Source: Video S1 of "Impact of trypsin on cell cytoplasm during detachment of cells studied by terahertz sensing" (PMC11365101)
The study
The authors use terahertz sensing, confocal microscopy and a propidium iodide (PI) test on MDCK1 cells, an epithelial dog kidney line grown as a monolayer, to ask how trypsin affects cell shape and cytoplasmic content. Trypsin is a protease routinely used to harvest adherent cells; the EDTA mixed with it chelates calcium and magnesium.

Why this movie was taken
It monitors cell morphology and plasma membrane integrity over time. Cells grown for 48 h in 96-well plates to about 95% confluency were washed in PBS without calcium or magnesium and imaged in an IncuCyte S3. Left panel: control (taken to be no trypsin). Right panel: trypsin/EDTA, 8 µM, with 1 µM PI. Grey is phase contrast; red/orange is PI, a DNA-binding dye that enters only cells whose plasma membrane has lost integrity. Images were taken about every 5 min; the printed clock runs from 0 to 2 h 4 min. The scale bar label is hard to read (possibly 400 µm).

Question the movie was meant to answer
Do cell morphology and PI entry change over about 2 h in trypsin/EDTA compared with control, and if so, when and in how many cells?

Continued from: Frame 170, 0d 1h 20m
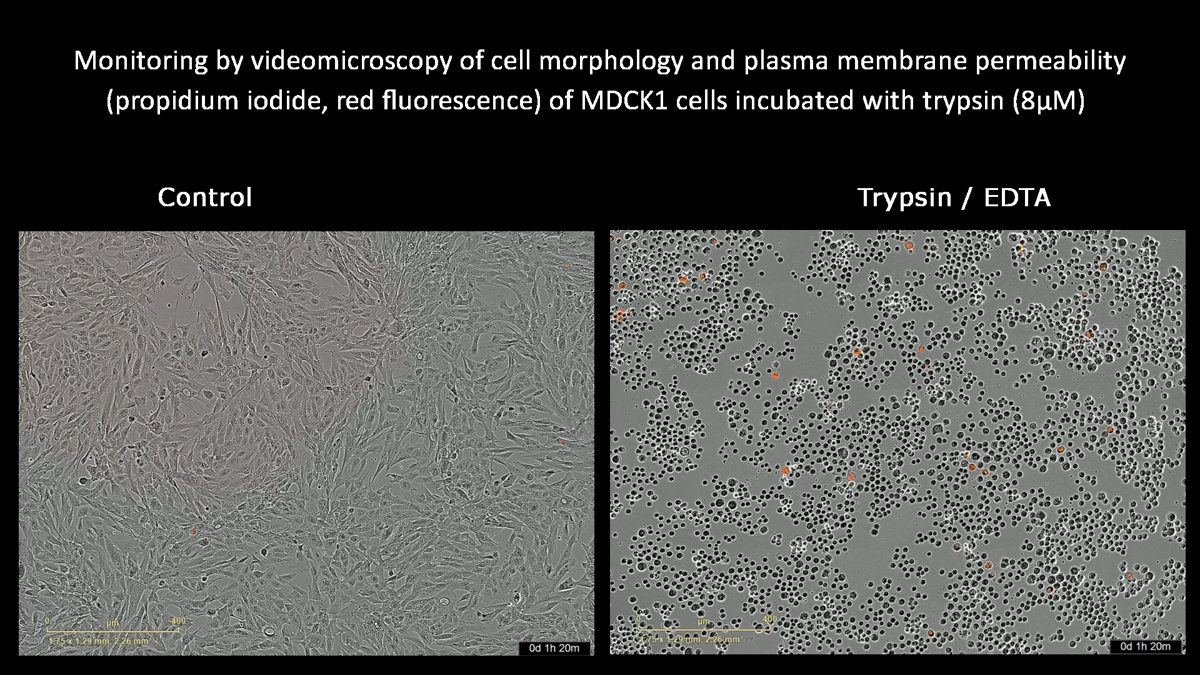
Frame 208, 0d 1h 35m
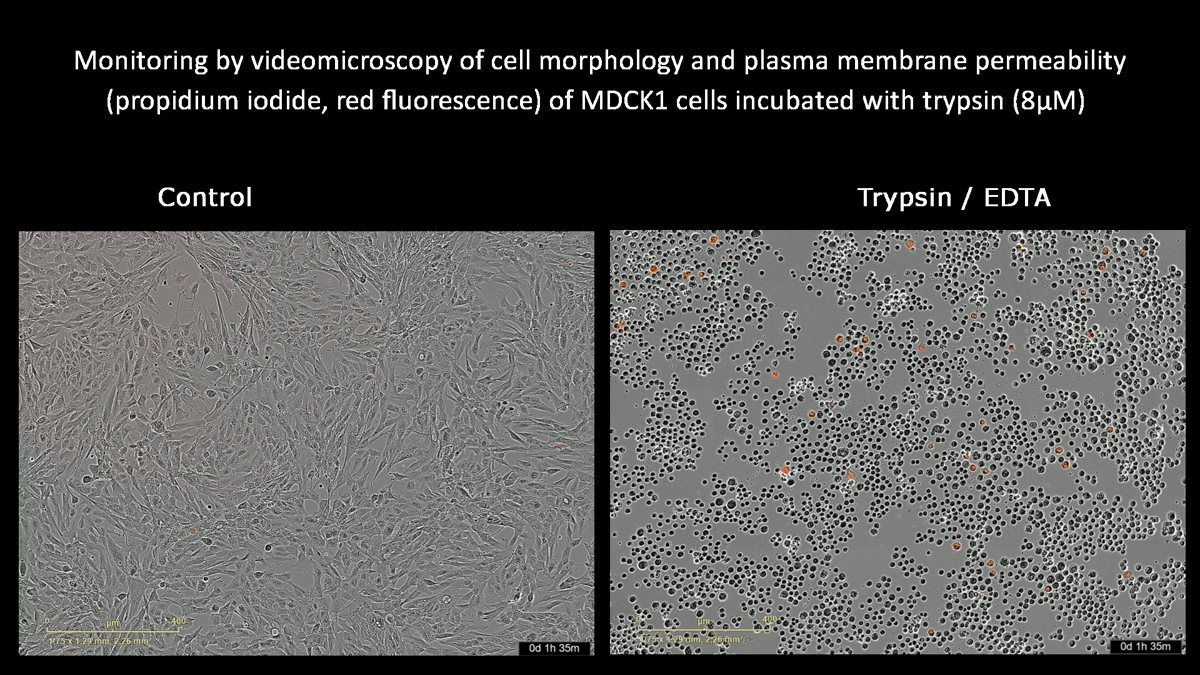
Membrane failure is spreading further through the detached population, still one cell at a time: PI now marks about 38 treated cells, up from 24, among some three thousand. By 85 minutes one more cell in the upper group is stained, and a cell in a lower cluster has gone from a trace to strong. In a small central group one cell goes from faint to strong by 90 minutes and a neighbour joins it, making three stained cells. About six cells are added between 85 and 90 minutes and about four more by 95, including one near the upper edge that was in view and unstained five minutes earlier. Three quarters or more of the cells hold their places, so most additions are dye entering cells already in view.

Several newly stained cells are large, round and mottled, and those that stain tend to have been somewhat larger than typical beforehand. They do not visibly grow before the dye enters: one had been large since 30 minutes and looks, if anything, more compact once stained. Size may therefore mark a more fragile cell rather than a swelling one. Yet other large, mottled cells stay unstained throughout, so this appearance does not mean imminent rupture. Neighbouring failures could reflect shared local stress or chance.

Control cells stay spread, with three PI-positive, so prolonged trypsin/EDTA treatment, including the detachment it causes, remains the likely driver.

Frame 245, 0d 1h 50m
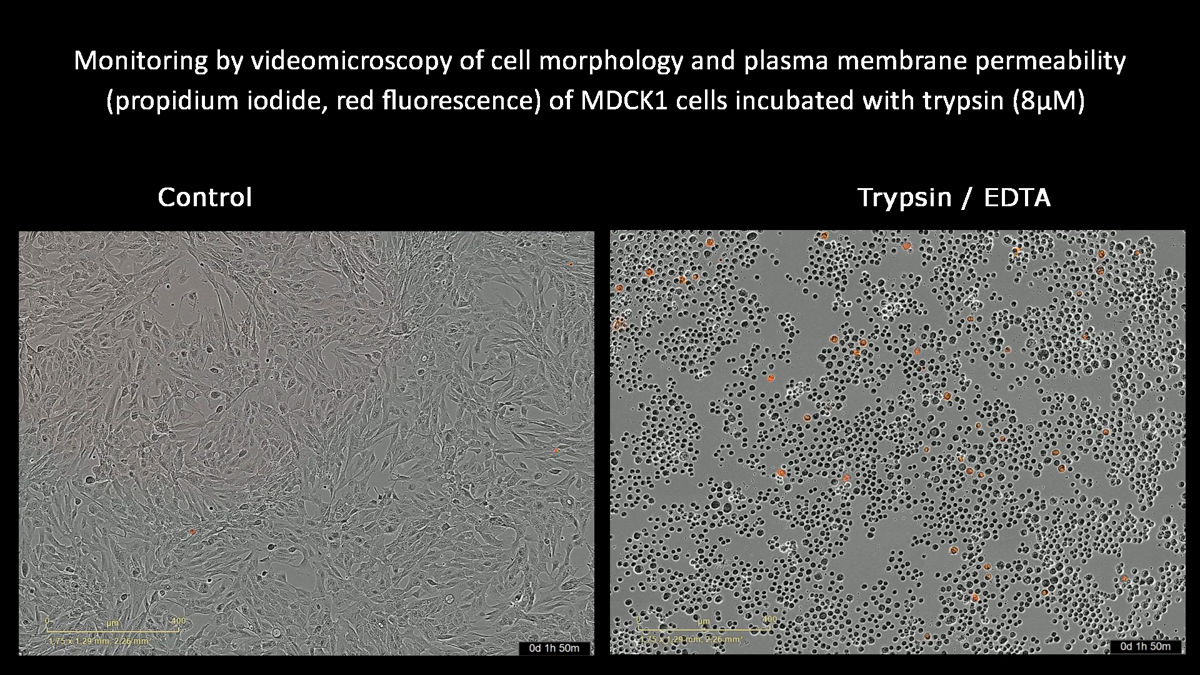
Membrane failure continues cell by cell but adds far fewer cells than in the previous interval: PI now marks about 41 treated cells, up from 38. One central cell stains by 100 minutes, and a cell in a lower group that carried only a trace becomes strong. Another, in the central region, is clearly stained by 105 minutes with no clear signal five minutes earlier, so dye entry can be abrupt once the membrane opens; it had sat there as a large, mottled, unstained sphere for many minutes. All three remain stained at 110 minutes, and the last five minutes add none. With so few events, the slower increase could be chance rather than recovery.

The clusters keep their arrangement and most cells remain PI-negative spheres, so detachment does not commit the population to rapid rupture. Large, mottled cells persist both with and without PI, which suggests that cells differ in how long they tolerate the stress. Control cells stay spread, with three PI-positive.

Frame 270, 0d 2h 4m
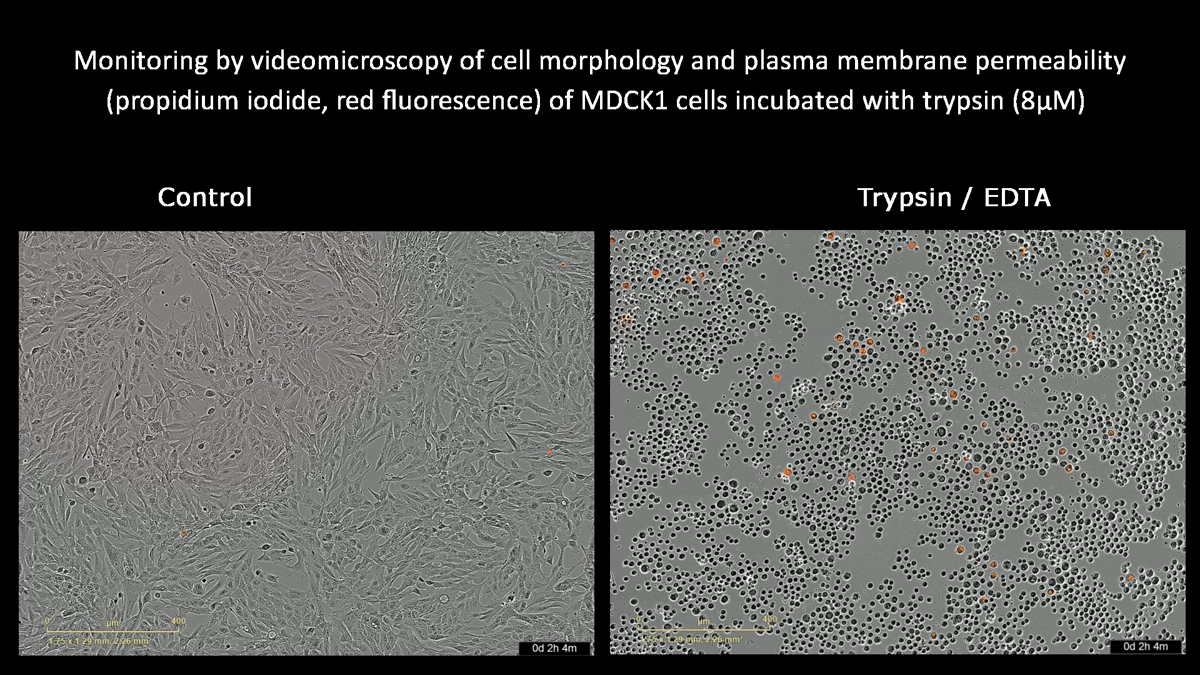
The detached cells end the movie as they have been since about 25 minutes, as spheres that mostly hold their membranes closed, with only a few more failures: PI marks about 43 treated cells, roughly two more than at 1 h 50 min and only one to two percent of the population. One cell in the small central group stains by 1 h 55 min, making four there. A strong signal in the upper heap, absent at 1 h 55 min, appears by 2 h 4 min and probably reports a fresh breach, although piled cells could have shifted. The clusters otherwise move together, as expected from a field shift.

Shape and integrity are therefore largely uncoupled: detachment finished within about 25 minutes, whereas PI entry became clear only after about 50 minutes. The control cells stay spread, with three PI-positive, so slow permeabilization follows the treatment. Trypsin, ion loss and detachment cannot be separated here, and PI-negative does not mean unharmed.

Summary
Adherent cells stay flat because integrins grip the substrate and cadherins join neighbours, holding the actomyosin cortex under tension. Trypsin cuts surface proteins, while EDTA removes the calcium and magnesium that adhesion needs. At 0 min the cells in both wells were spread. By 15 min almost all treated cells had retracted, and by about 25 min they were smooth spheres, probably shaped by cortical tension and internal pressure. Loose clusters then drifted and settled: the share of cells keeping their place between images rose from about a fifth at 25–30 min to about half by 50 min and about 80% by 1 h 35 min. Some piled heaps flattened while others persisted.

Membrane failure came later and cell by cell. PI marked two treated cells clearly at first, eight to ten from 25 to 50 min, 17 at 1 h 5 min, 24 at 1 h 20 min, 38 at 1 h 35 min, 41 at 1 h 50 min and 43 at 2 h 4 min, among some three thousand. Typical sphere size did not change. Control cells stayed spread and at least two divided, with one to three PI-positive. Cells thus lost anchorage long before any of the later membrane failures.

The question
Yes: both change, on different timescales. Almost every treated cell rounds by 15 min, and rounding is complete by about 25 min (compare 0 and 30 min). PI entry appears to rise slightly by 25 min, partly because already stained cells come into focus, then clearly after 50 min, reaching only one to two percent by 2 h 4 min (compare 50 min, 1 h 20 min and 2 h 4 min). Control cells show neither change, beyond rounding to divide and one added PI signal that may be a loose dead cell.

The movie answers clearly for shape and for the low extent of PI entry, but only partly for its exact onset and percentage, because early images are out of focus, cells drift and pile up, and there is one field per condition. No image falls between 0 and 15 min, so the start of rounding is not seen. It cannot separate trypsin, EDTA and detachment, or detect leaks too small for PI.

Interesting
1. Large, mottled spheres are present from the start of rounding, and cells that later take up PI tend to be larger than typical before they stain, yet many large ones still exclude it. Large or multinucleate cells, known in elongated, flat MDCK clones (PMC3772841), may be more fragile. Fairly sure that the population does not swell, less sure of the link with size, since crowding blurs the measurement. Test: stain nuclei with a permeant dye, track single-cell volume with calcein and PI, and vary osmolarity.

2. Several early PI-positive cells, one of them tailed, stay put while most clusters move; later ones are mostly round. Cells injured before or during detachment may lack the energy to retract. Fairly sure of the immobility, unsure of the cause, because a fifth to a third of cells, nearly all unstained, also stay put then. Test: add PI before treatment, compare ATP-depleted cells, and wash gently to check attachment.

3. Four cells in one small central group become PI-positive by 1 h 55 min, while most clusters remain unstained. Failing cells might stress their neighbours, or this could be chance. Low confidence. Test: compare PI positions with random relabelling across replicate wells, and compare dispersed with clustered cells.

